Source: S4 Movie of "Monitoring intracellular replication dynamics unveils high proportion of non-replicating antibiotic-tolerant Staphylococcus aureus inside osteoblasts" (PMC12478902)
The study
The authors infect the human osteoblastic cell line MG63 with reference strains and clinical isolates of S. aureus, and follow bacteria and host cells one cell at a time by automated spinning-disk confocal microscopy, with or without antibiotics.

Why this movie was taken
It is one single-cell example from the comparison of strains, here the reference strain HG001, with no antibiotic treatment indicated. Host cells are labelled with CellTracker Red CMTPX (red). Bacteria carry a plasmid for constitutive GFP (green; its area is used as a measure of bacterial population size) and were pre-labelled before infection with eFluor-450 (blue; the dye is diluted two-fold at each bacterial division). After 2 h of co-incubation (MOI 8 in this series), lysostaphin was added and kept in the medium to kill extracellular bacteria; this marks time zero. Images were taken hourly; the printed clock runs from 1 to 24 hpi (hours post-infection). Single panel, 24 frames. Scale bar 10 µm.

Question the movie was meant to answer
What happens over time to the green and blue bacterial signals, their number and arrangement, and to the host cell that contains them?

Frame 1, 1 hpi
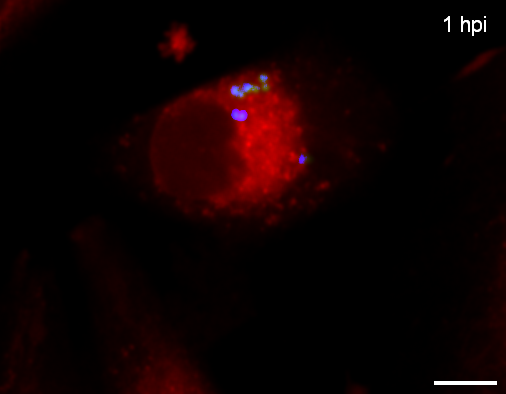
An MG63 osteoblast-like cell is hosting S. aureus HG001 that it took up during the 2 h co-incubation. In other work, this uptake depends largely on bacterial fibronectin-binding proteins bridging through fibronectin to host α5β1 integrin [PMC12802258]. Internalised cocci first sit in endosomal vacuoles, where they may be killed, persist or replicate, and some escape to the cytosol. Lysostaphin cuts the pentaglycine bridges of the staphylococcal wall but enters host cells poorly, so it mainly removes extracellular bacteria. The two bacterial signals probe different things: GFP area tracks population size, while eFluor-450 halves at each division, so bacteria that keep the dye have divided little.

At 1 hpi the host looks intact, with CellTracker filling a granular cytoplasm beside a large, dimmer nucleus. It carries few bacteria: a row of about six cocci near the cell margin, a pair touching the nuclear edge, and a small focus at the far side of the dense cytoplasm. Most keep strong eFluor, but about two cocci in the row are GFP-positive and already dye-poor, so division may have begun there. GFP is strongest in the row, weaker in the pair, where it still resolves two cocci, and barely detectable beside the small focus. The pair may express the reporter weakly or keep GFP made before uptake, although dye spill-over cannot be excluded from this frame. The frame cannot show whether any bacteria are in vacuoles or the cytosol.

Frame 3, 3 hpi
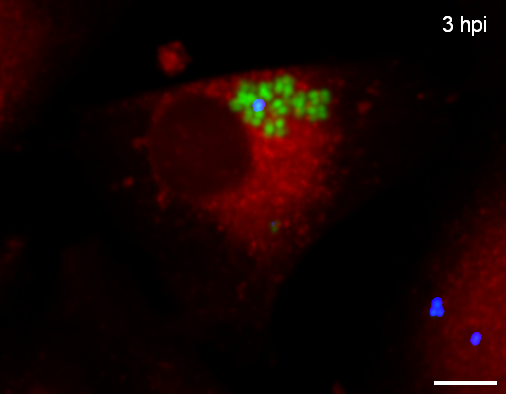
HG001 has started replicating inside the osteoblast, from the row near the cell margin. Its roughly six cocci become about 14 by 2 hpi and about 27 by 3 hpi, a doubling time of about an hour or slightly less. Pairs and tetrads fit S. aureus dividing in successive perpendicular planes. Their GFP also brightens, suggesting active protein synthesis, while eFluor is almost gone by 2 hpi. The dye is displayed almost as all or none, so one or two halvings could carry cocci from saturation to invisibility if they began near the cut-off, as the dye-poor cocci of the row suggest; shedding of labelled wall may add to it.

Fate differs within this one host. The eFluor-bright pair by the nucleus has not divided by 2 hpi and keeps weak GFP; at 3 hpi it is probably the one compact bright focus among the growing cocci, seen end-on, where their GFP masks its own. The small focus moves through the cytoplasm and fades without multiplying, through degradation or by leaving the focal plane. A neighbouring cell holds at least three eFluor-bright cocci, with weak GFP in each. The growing host stays intact, its nucleus bordered but not invaded; vacuolar and cytosolic growth remain indistinguishable.

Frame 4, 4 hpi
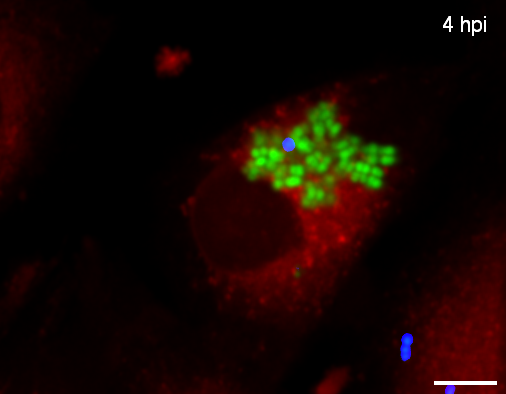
HG001 keeps replicating at about the same pace. Countable cocci double, from about 27 to about 53, and GFP area rises slightly more than twofold between 3 and 4 hpi, so growth has not visibly slowed. The progeny stay in packets of four to eight, as expected when daughters divide in alternating planes and separate incompletely. CellTracker-filled cytoplasm lies between the packets, which argues against one tight common vacuole but fits either several vacuoles or cytosolic growth.

The eFluor-bright focus keeps the size of the original pair or slightly less, so it is probably that pair seen end-on. It now sits in a gap where a weak GFP signal of its own can be made out, far below that of the growers. It is non-dividing although it shares a host with fast growers; it may be dormant, or dead with GFP still retained. The small focus persists faintly without growing, and the adjacent cell's bacteria still keep eFluor and weak GFP without multiplying.

The host's nucleus shifts by more than 10 µm while nearby debris barely moves, so the cell is probably migrating. Its outline and nuclear border remain intact: this load is not yet visibly toxic.

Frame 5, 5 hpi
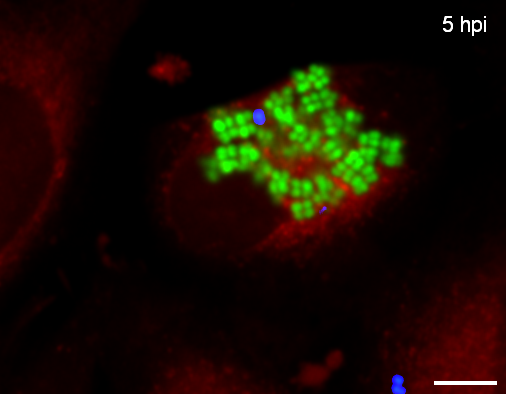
HG001 keeps multiplying, and its progeny now spread through the osteoblast's perinuclear cytoplasm. Countable cocci and GFP area again rise by somewhat less than twofold in the hour, to about a hundred cocci in view, so nothing yet suggests nutrient limitation or effective host restraint. The cocci lie in clearer tetrads and packets of about eight, and the territory they span nearly doubles. S. aureus is non-motile, so growth pressure and host cytoplasmic movement probably push the packets apart. CellTracker-filled cytoplasm runs between them and fills a central gap, further weakening the case for one shared vacuole without showing whether each packet is enclosed.

The eFluor-bright focus, probably the original pair seen nearly end-on, travels among the packets. It is slightly oval, has weak GFP centred on it and shows no division. A small eFluor fleck beside a packet is bright again; if it is the earlier small focus, its fading was at least partly loss of focus. The neighbour's group keeps its dye and weak GFP without growing.

Packets line and partly overlap the nuclear edge, while dense host cytoplasm narrows to a strip beyond them. The host still retains CellTracker, with no visible lysis.

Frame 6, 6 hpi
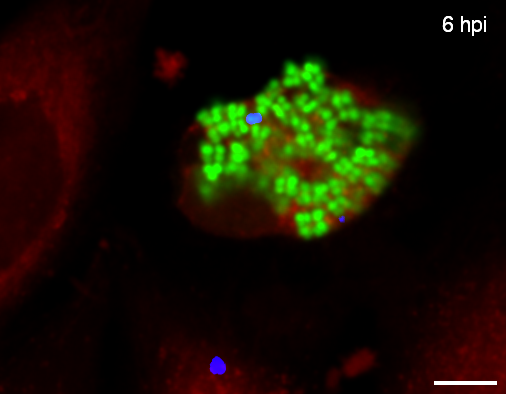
The osteoblast is now contracting around its bacterial load, the first visible sign that infection is changing the host. Its thin outer cytoplasm has drawn in, shrinking its visible area by roughly a fifth and leaving a compact, sharply edged cell whose margin lies close against the nucleus. In infected HeLa cells, contraction and rounding accompany replication and precede death, and depend strongly on the secreted protease staphopain A [PMC8443034]. A similar early cytotoxicity is likely here, but tail retraction during migration could look alike. CellTracker is retained, so there is no evidence of gross lysis.

HG001 still multiplies, with packets now filling most of the cytoplasm and overlying part of the nucleus. Countable cocci rise by less than twofold, but more lie out of focus in what is probably a thicker cell, so slowing cannot be inferred.

The eFluor-bright focus is two-lobed, with two weak GFP spots about 1 µm apart, much as the pair looked at 1 to 2 hpi. It is therefore best read as the same undivided pair turned side-on, not a late division. The small fleck persists without growing. A neighbour carries an eFluor-bright body with no detectable GFP, unlike the weakly GFP-positive group seen earlier. Its strong dye without GFP shows that dye spill-over is an unlikely source of the weak GFP in the others.

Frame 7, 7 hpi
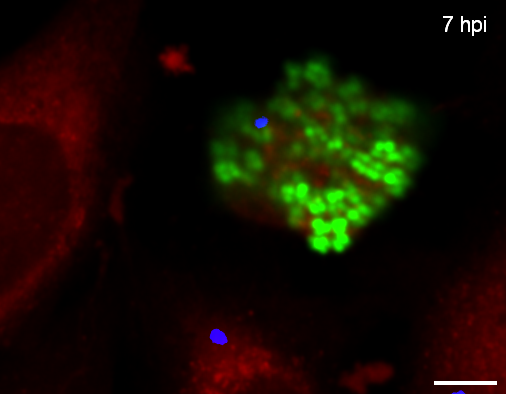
The infected osteoblast keeps rounding up and is probably losing its flat attachment to the substrate. Its margin now follows the bacterial mass, and most packets blur while those on one side stay sharp, as expected if a thicker or tilted cell carries them out of the focal plane. The widespread GFP dimming is therefore poor evidence of bacterial death. CellTracker also weakens, especially over the nucleus, while neighbours keep theirs. Defocus could explain this, but early dye leakage through a damaged membrane cannot be excluded; there is no burst or dispersal of bacteria.

HG001 packets largely keep their relative positions. Those still in focus look fuller and brighter, suggesting continued growth, but total doubling can no longer be judged.

The eFluor-bright pair looks compact again, probably tilted or defocused, and has not multiplied. Its weak GFP can no longer be separated from the blur around it. The small fleck is no longer visible, either degraded or out of focus. The neighbour's eFluor-bright body persists without GFP.

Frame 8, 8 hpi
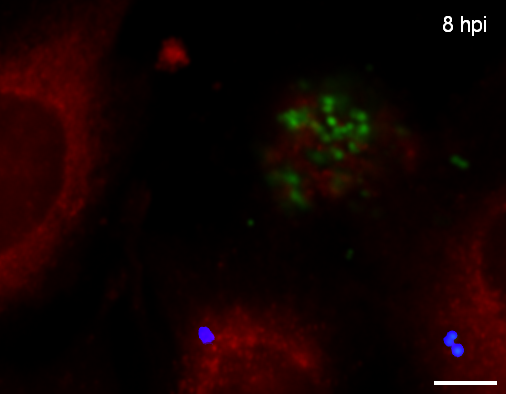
The osteoblast has broken down, and most of its HG001 population has lost its GFP signal. Within one hour the compact, packed cell becomes a ragged CellTracker remnant with no clear margin or nucleus, and GFP area falls by over 90%. The remaining cocci are dimmer and fewer, and several lie singly or in pairs well outside it, so some have been released. This supports membrane damage as a contributor to the CellTracker dimming at 7 hpi. Staphylococcal toxins and sheer bacterial load probably drove the lysis.

Once the host membrane fails, lysostaphin in the medium can reach the cocci; wall digestion would burst them and let GFP diffuse away, probably explaining the abrupt loss. Dispersal and defocus may add to it. The remaining GFP-positive cocci may be shielded by debris or not yet digested.

The host's eFluor-bright pair is gone from view, whether lysed or displaced. Neighbours stay intact. One again shows three eFluor-bright cocci with weak GFP, probably the same three seen at 2 to 5 hpi and unchanged in number; the other's eFluor-bright body still lacks GFP.

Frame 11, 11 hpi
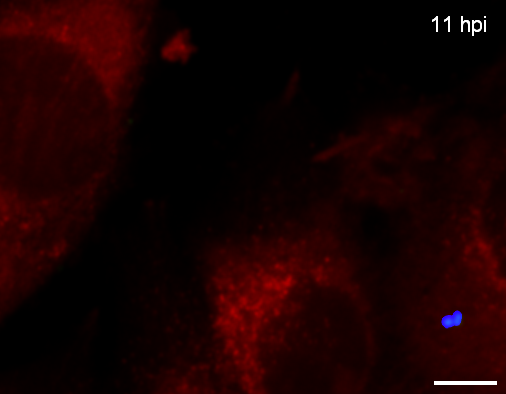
The released HG001 population has been almost entirely eliminated. By 9 hpi the many GFP-positive cocci left on the host remnant are gone, along with most of the scattered ones, and only occasional faint specks appear through 11 hpi. Loss this fast and complete supports lysostaphin digestion of cocci once the host membrane failed, although some may have washed out of the focal plane. Any shielding by debris was brief. No new GFP-positive cluster grows in a neighbour, so this burst has not visibly seeded another infection while extracellular killing continues.

The dead osteoblast persists as a dim, pitted CellTracker ghost that shifts and shrinks, probably cross-linked dye-protein debris.

Neighbours stay intact and move or spread around it. One keeps its compact group of three eFluor-bright cocci, whose number and weak GFP do not change. They are not dividing, yet still hold GFP, which fits dormancy although dead cocci with intact walls are not excluded. Another neighbour's GFP-negative eFluor body is out of view by 9 hpi, too abruptly for dilution by division; movement out of the focal plane or detachment is likelier.

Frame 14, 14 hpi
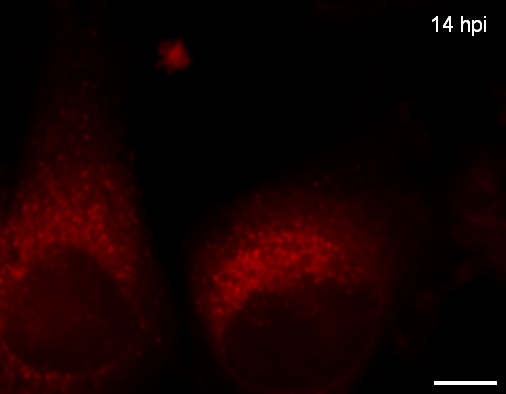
A second intracellular HG001 population comes into view, this time inside a distinct vacuole. At 13 hpi seven or eight GFP-bright cocci without evident eFluor sit in a round space some 5 µm wide that excludes CellTracker, unlike the packets closely surrounded by cytoplasm in the first host. At 12 hpi at least three GFP-positive cocci, only one clearly dye-bright, lay in similar cytoplasm partly cut off by the field edge. They may be the same group, incompletely seen. If so, some had divided already and the group probably came from the original inoculum, since the burst progeny had lost their dye; hourly frames cannot prove the link.

The non-growing group separates into a pair and a single coccus by 13 hpi, still dye-bright with weak GFP; this is movement apart, not division. A dye-bright, GFP-negative body shows at 12 hpi at the margin of the cell that carried one until 8 hpi. It may be the same body back in focus, so its earlier loss need not have been clearance.

Also at 12 hpi an osteoblast beside the vacuole-bearing cell appears rounded, with a bright rim and mottled interior; mitosis and early death cannot be told apart.

By 14 hpi no bacteria are visible. The osteoblasts have shifted markedly, so loss from the field or focal plane is likelier than clearance. The two cells best seen keep CellTracker and intact nuclear borders, while the dead host's pitted ghost has lost its recognisable outline.

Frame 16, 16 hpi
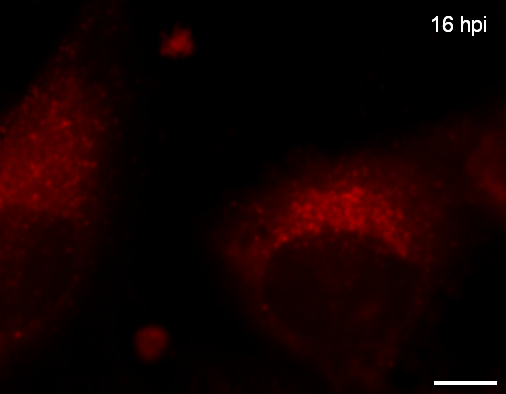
The surviving osteoblasts are migrating and show no visible bacterial burden. Over two hours their nuclei each shift by roughly 7 to 8 µm relative to a spiky piece of debris that has been present since 1 hpi, and the cells draw apart, so stage drift alone cannot explain it. In the fully framed cell, the granular perinuclear cytoplasm swings round the nucleus toward its direction of travel. Other migrating cells often orient their Golgi and centrosome this way, but CellTracker does not identify organelles. Both cells keep their dye, and the nuclear border stays smooth where it is in view.

No GFP or eFluor appears through 16 hpi. At the first host's pace, about eight cocci at 13 hpi would have become roughly sixty, so unseen growth in the imaged cytoplasm is unlikely; the vacuole's bacteria probably left the view, stopped growing or died. Tiny dark spaces in the cytoplasm contain no visible bacteria.

A smooth, CellTracker-positive body about 5 µm wide now lies between the cells, possibly a shed cell fragment that drifted in.

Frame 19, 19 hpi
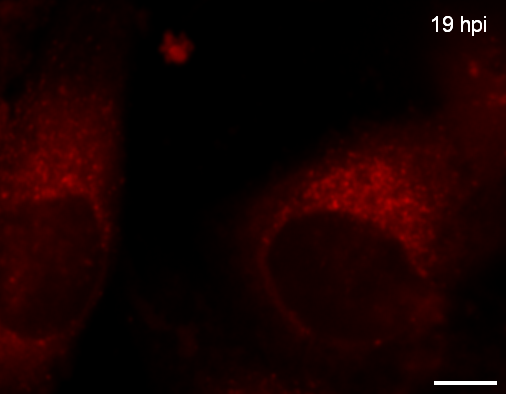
The surviving osteoblasts remain intact through 19 hpi, and no replicating HG001 is visible in them. Both main cells retain CellTracker and smooth nuclear borders, with none of the rounding that preceded the first host's lysis. The fully framed cell has almost stopped travelling, yet its granular perinuclear cytoplasm swings further around the nucleus, toward a neighbour spreading in beside it. This weakens the earlier link to migration direction; internal reorganisation or nuclear rotation could also explain it. The other cell's nucleus moves about 5 µm further into view.

At 18 hpi, an eFluor-bright body without evident GFP appears at the field edge beside this cell's framed neighbour, then is gone at 19 hpi. At about 2 µm wide and cut off by the edge, it could be one or two dye-retaining cocci, probably dead or non-dividing. Its identity with the earlier non-growing bacteria is unproven, and such a brief appearance fits movement rather than clearance. The smooth CellTracker-positive body is gone by 17 hpi, consistent with a loose fragment.

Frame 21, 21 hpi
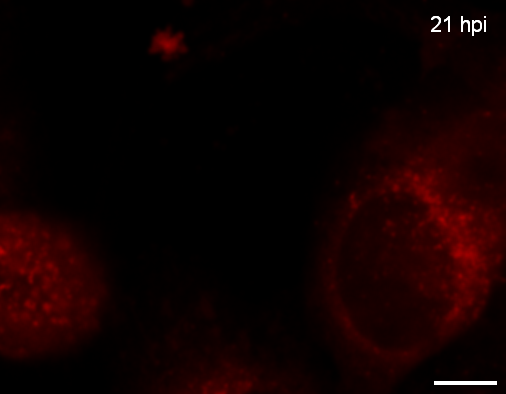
One surviving osteoblast rounds up abruptly between 20 and 21 hpi. It is still spread with a clear nuclear border at 20 hpi, then appears as a compact, brighter, coarsely granular body with no visible nucleus. Entry into mitosis could explain this, since nuclear envelope breakdown removes the dye-poor nuclear area, but so could early death or detachment. There is no DNA marker, and the focal plane may pass above the nucleus. Unlike the first host, it shows no GFP-positive bacterial load.

The other main cell stays intact and moves its nucleus about 10 µm, mostly after 20 hpi, toward the side where its granular cytoplasm had already swung. This revives the link to migration polarity that I had weakened.

At 20 hpi an eFluor-bright body with faint GFP lies over the spreading neighbour, then is gone at 21 hpi. At about 3 µm long, it is probably two or more non-dividing cocci carried through the view. No replicating HG001 is visible.

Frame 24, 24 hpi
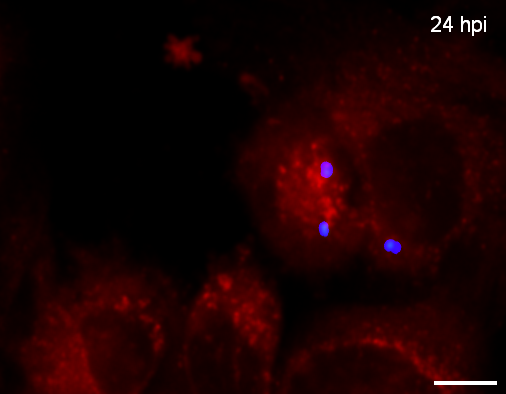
The surviving osteoblasts now carry dye-retaining, non-growing HG001, the opposite fate to the fast-replicating population that preceded lysis. One eFluor-bright body about 3 µm long, with almost no GFP, is visible at 23 hpi. By 24 hpi there are three: two over the granular cytoplasm of a cell that has moved into view, and a two-lobed one beside its neighbour's nucleus. All three have weak GFP, but in the two-lobed body only one lobe shows it clearly. They arrive with moving cells, and their strong dye argues against repeated division. Each is probably one or two cocci that have scarcely divided since uptake. Retained GFP favours intact cocci, but viability cannot be judged, and the display could hide one or two dye halvings.

The osteoblast that rounded up at 21 hpi becomes smaller and angular at 22 hpi. Compact, irregular cells occupy that side at 23 hpi, and by 24 hpi two spread cells there show dye-poor nuclear areas. This favours mitosis and daughter re-spreading over death, although hourly frames do not prove lineage. No visible host cell is lysing.

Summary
S. aureus HG001 taken up by MG63 cells can either replicate or persist without growing. From 1 to 5 hpi, about six cocci in one osteoblast multiply to about a hundred in view, doubling in about an hour, and lie in tetrads and packets amid CellTracker-filled cytoplasm. The host contracts at 6 hpi, rounds and dims at 7 hpi, and has lysed by 8 hpi, probably through toxins and bacterial load. Once exposed, most cocci lose GFP by 9 hpi, as expected if lysostaphin digests them. No new infection visibly arises from the burst.

Neighbouring osteoblasts survive and migrate. A small GFP-bright group appears in one at 13 hpi, then leaves view. Dye-retaining cocci that do not multiply recur in or over other cells, including at 24 hpi. Many of them keep weak GFP; a few bodies show almost none.

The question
The movie answers this clearly for the first host and only partly for the other cells. At 1 hpi it holds a short row of cocci, most of them eFluor-bright with weak GFP, and one eFluor-bright pair. GFP-positive cocci then expand into packets while their eFluor disappears (2 to 5 hpi), so the growing population has divided. The eFluor-bright pair stays undivided among them, seen end-on or side-on as it turns. The host contracts at 6 to 7 hpi and has lysed by 8 hpi, and nearly all GFP is gone by 9 to 11 hpi. In a neighbour, three dye-bright cocci with weak GFP stay three whenever they are fully in view from 2 to 13 hpi. Cells moving through the field, hourly sampling and one focal plane prevent continuous tracking of the bacteria seen at 13 and 24 hpi, and neither weak nor absent GFP tells whether a coccus is alive.

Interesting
First, a dye-bright pair with weak GFP stays undivided among fast growers until about 7 hpi, and three similar cocci do the same in a neighbour until 13 hpi. An equally dye-bright body has no GFP at all, so dye spill-over is unlikely to explain the weak signal. The weakly GFP-positive cocci carry the reporter and are largely intact; they could be dormant, or dead without lysis, perhaps in a different compartment. Their lack of growth is fairly certain, their state is not. A viability reporter, LAMP1 labelling and regrowth after sorting would separate these.

Second, packets in the lysed host intermingle with cytoplasm, whereas seven or eight cocci at 13 hpi lie in a round, dye-excluding space. In a companion HG001 movie the growing mass instead stays a smooth oval that displaces CellTracker, so the irregular spread is not the strain's only pattern. This may mean cytosolic versus vacuolar growth; in HeLa cells, cytosolic location goes with high replication and rapid host death [PMC9684519]. Confidence is low, from so few examples. A cytosolic wall-binding escape reporter with LAMP1, or correlative electron microscopy, would test it.

Third, eFluor falls almost out of view between 1 and 2 hpi while the cocci roughly double. The dye is displayed almost as all or none, and some cocci are already dye-poor at 1 hpi, so the display cut-off may account for much of this. Wall shedding could add to it and would make the dye overcount divisions, but the movie does not require it. Raw intensities per coccus, imaged every few minutes and compared with counted divisions, would decide.

